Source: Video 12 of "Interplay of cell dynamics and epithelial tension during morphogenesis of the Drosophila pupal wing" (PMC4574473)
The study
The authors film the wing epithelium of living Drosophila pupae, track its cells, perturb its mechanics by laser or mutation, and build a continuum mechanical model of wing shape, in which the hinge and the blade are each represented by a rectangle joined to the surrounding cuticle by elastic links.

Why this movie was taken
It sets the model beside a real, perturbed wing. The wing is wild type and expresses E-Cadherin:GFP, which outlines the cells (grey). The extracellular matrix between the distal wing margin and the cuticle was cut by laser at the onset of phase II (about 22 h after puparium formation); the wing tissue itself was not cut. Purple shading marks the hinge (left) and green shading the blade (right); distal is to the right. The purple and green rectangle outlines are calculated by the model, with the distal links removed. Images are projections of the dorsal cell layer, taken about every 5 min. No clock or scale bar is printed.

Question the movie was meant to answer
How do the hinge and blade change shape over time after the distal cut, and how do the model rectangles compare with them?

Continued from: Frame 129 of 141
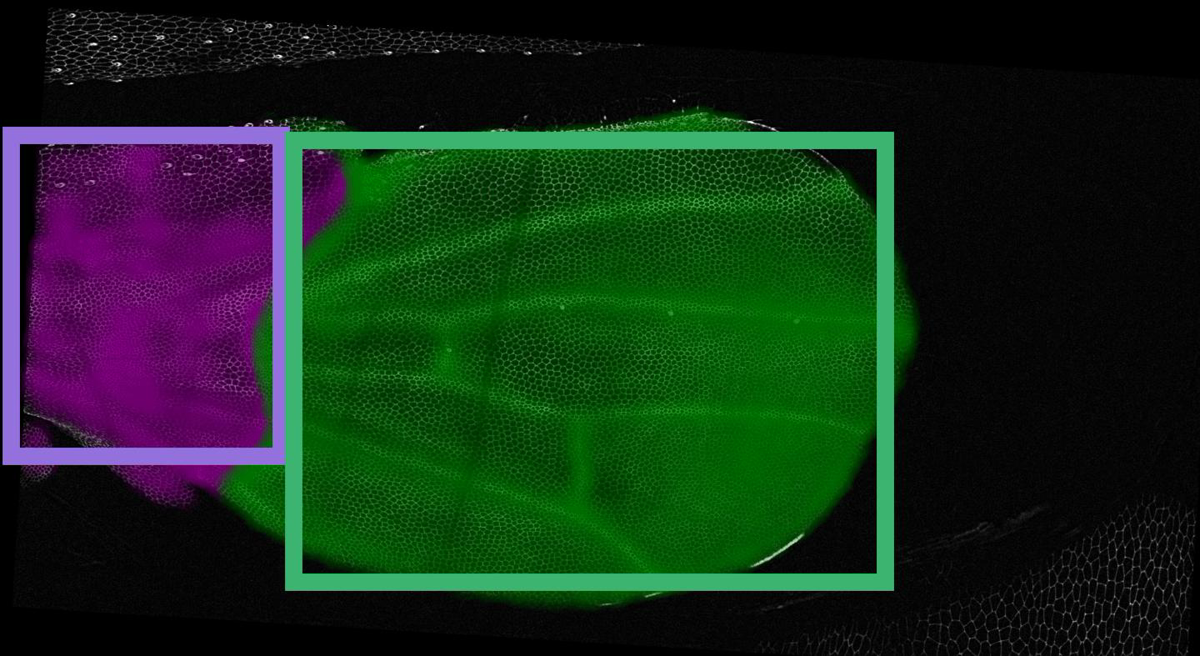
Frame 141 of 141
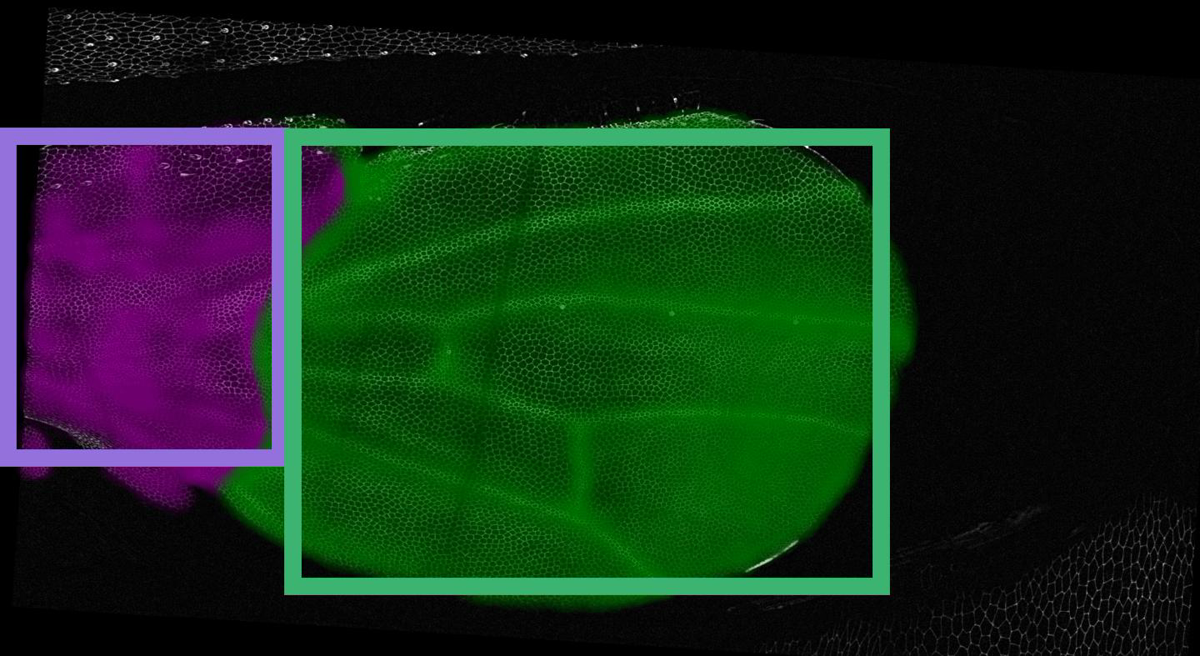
The blade has settled along its length: over this last 1.2 hours, its boundary with the hinge, the L3 points and the posterior crossvein stay in place along the axis, and the tip withdraws by no more than a trace. The blade does not spring back distally. The proximal hinge, however, still slides bodyward a little while the distal hinge stays put, stretching the hinge by another 3% or so. The hinge is therefore still loaded or remodelling from its proximal side; either its pull on the blade is balanced by surviving attachments, or stress in the blade has relaxed and the tissue has remodelled into this shape. A second cut would be needed to tell these apart.

The posterior margin keeps creeping posteriorly at about its earlier rate, broadening the blade by about 1%. The model blade widens by nearly 2% and shortens slightly, a little more than the tissue, and its hinge lengthens and drifts bodyward as the proximal hinge does.

Over the whole movie, model and wing agree on the main result: the hinge contracts and the blade moves toward it without elongating. This supports distal anchorage as the resistance that normally turns hinge pull into blade elongation, although the model misses uneven local strains.

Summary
The hinge contracts and pulls on the blade. In unperturbed wings, other work shows that Dumpy-dependent matrix holds the margin, so this pull elongates the blade (PMC10843330). With the distal anchorage cut, the blade yielded by moving.

The movie spans about 14 h (roughly 20–34 h after puparium formation, by the clock on Video 9, which shows the same wing), or 6 min per frame. The tip withdrew by about one-sixth of the blade's length: just over 40% of this in the first 2.6 h, about 70% by 5.6 h and over 95% by 11 h. Such slow retreat fits sustained contraction against viscous resistance better than elastic recoil alone. Along its centre, the tissue between proximal and distal hinge patches shortened by about 37% in 9 h, and by about half as much anteriorly. It then lengthened again by about 9% as the proximal hinge kept sliding bodyward behind a distal hinge that had nearly stopped.

The blade narrowed by about 3% by 5.6 h, then regained most of its width. Its anterior boundary with the hinge lagged, probably because of surviving attachments, so the boundary became bowed. Veins sharpened during the first 9–10 h, then held steady. The blade did not spring back, so its late arrest could mean balanced forces, relaxed stress or remodelling.

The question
The movie answers clearly for the blade but only partly for the hinge. The real blade retreats with nearly constant average length (a few percent longer along its centre, slightly shorter anteriorly), narrows slightly, then rewidens (frames 1, 57, 141). The model blade does likewise but exaggerates the width change: its length-to-width ratio goes from 1.3 to 1.4 and back. In Video 10, an uncut wild-type wing, the model blade instead rises from about 1.4 to 2.0 and does not rewiden.

The model hinge shortens by about 15% by frame 93, then lengthens to end 13% shorter; it narrows by about 10% by frame 57, ending 5% narrower. The tracked hinge follows the same course, including the late lengthening, but its central strip shortens far more. Tissue leaving the image edge and added posterior shading make its total size uncertain. The model misses the bowed boundary, the local strains and how fully the tip stops (frames 111–141). This movie itself contains no uncut control.

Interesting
1. The blade strains unevenly along its length. The two distal L3 points, probably campaniform sensilla (three lie on dorsal L3, PMC7252329), come about 13% closer together, while the proximal blade stretches by several percent. In the uncut wing of Video 10 the matching pair moves apart. The distal shortening is certain; its cause is not. Tracking cell areas, shapes and neighbour exchanges, with local laser ablation to compare tension, would test whether contraction, rearrangement or friction dominates.

2. The blade rewidens after about 6–7 h, as hinge shortening fades, and the hinge itself later lengthens. Axial tension may be falling, lateral attachments may be pulling the margins apart, or more proximal tissue may be stretching the hinge. The trend is moderately certain, though the blade's change is only a few percent. Cutting the lateral matrix at about 27 h should prevent rewidening if those attachments drive it.

3. Veins and the posterior crossvein sharpen, and bright protrusions, probably bristles, appear along the anterior margin, a few by about frame 75 and more by frame 141. Differentiation may therefore proceed independently of blade elongation. Early vein refinement is clear; normal timing is unproven. Vein and bristle markers in stage-matched cut and uncut wings would test this.

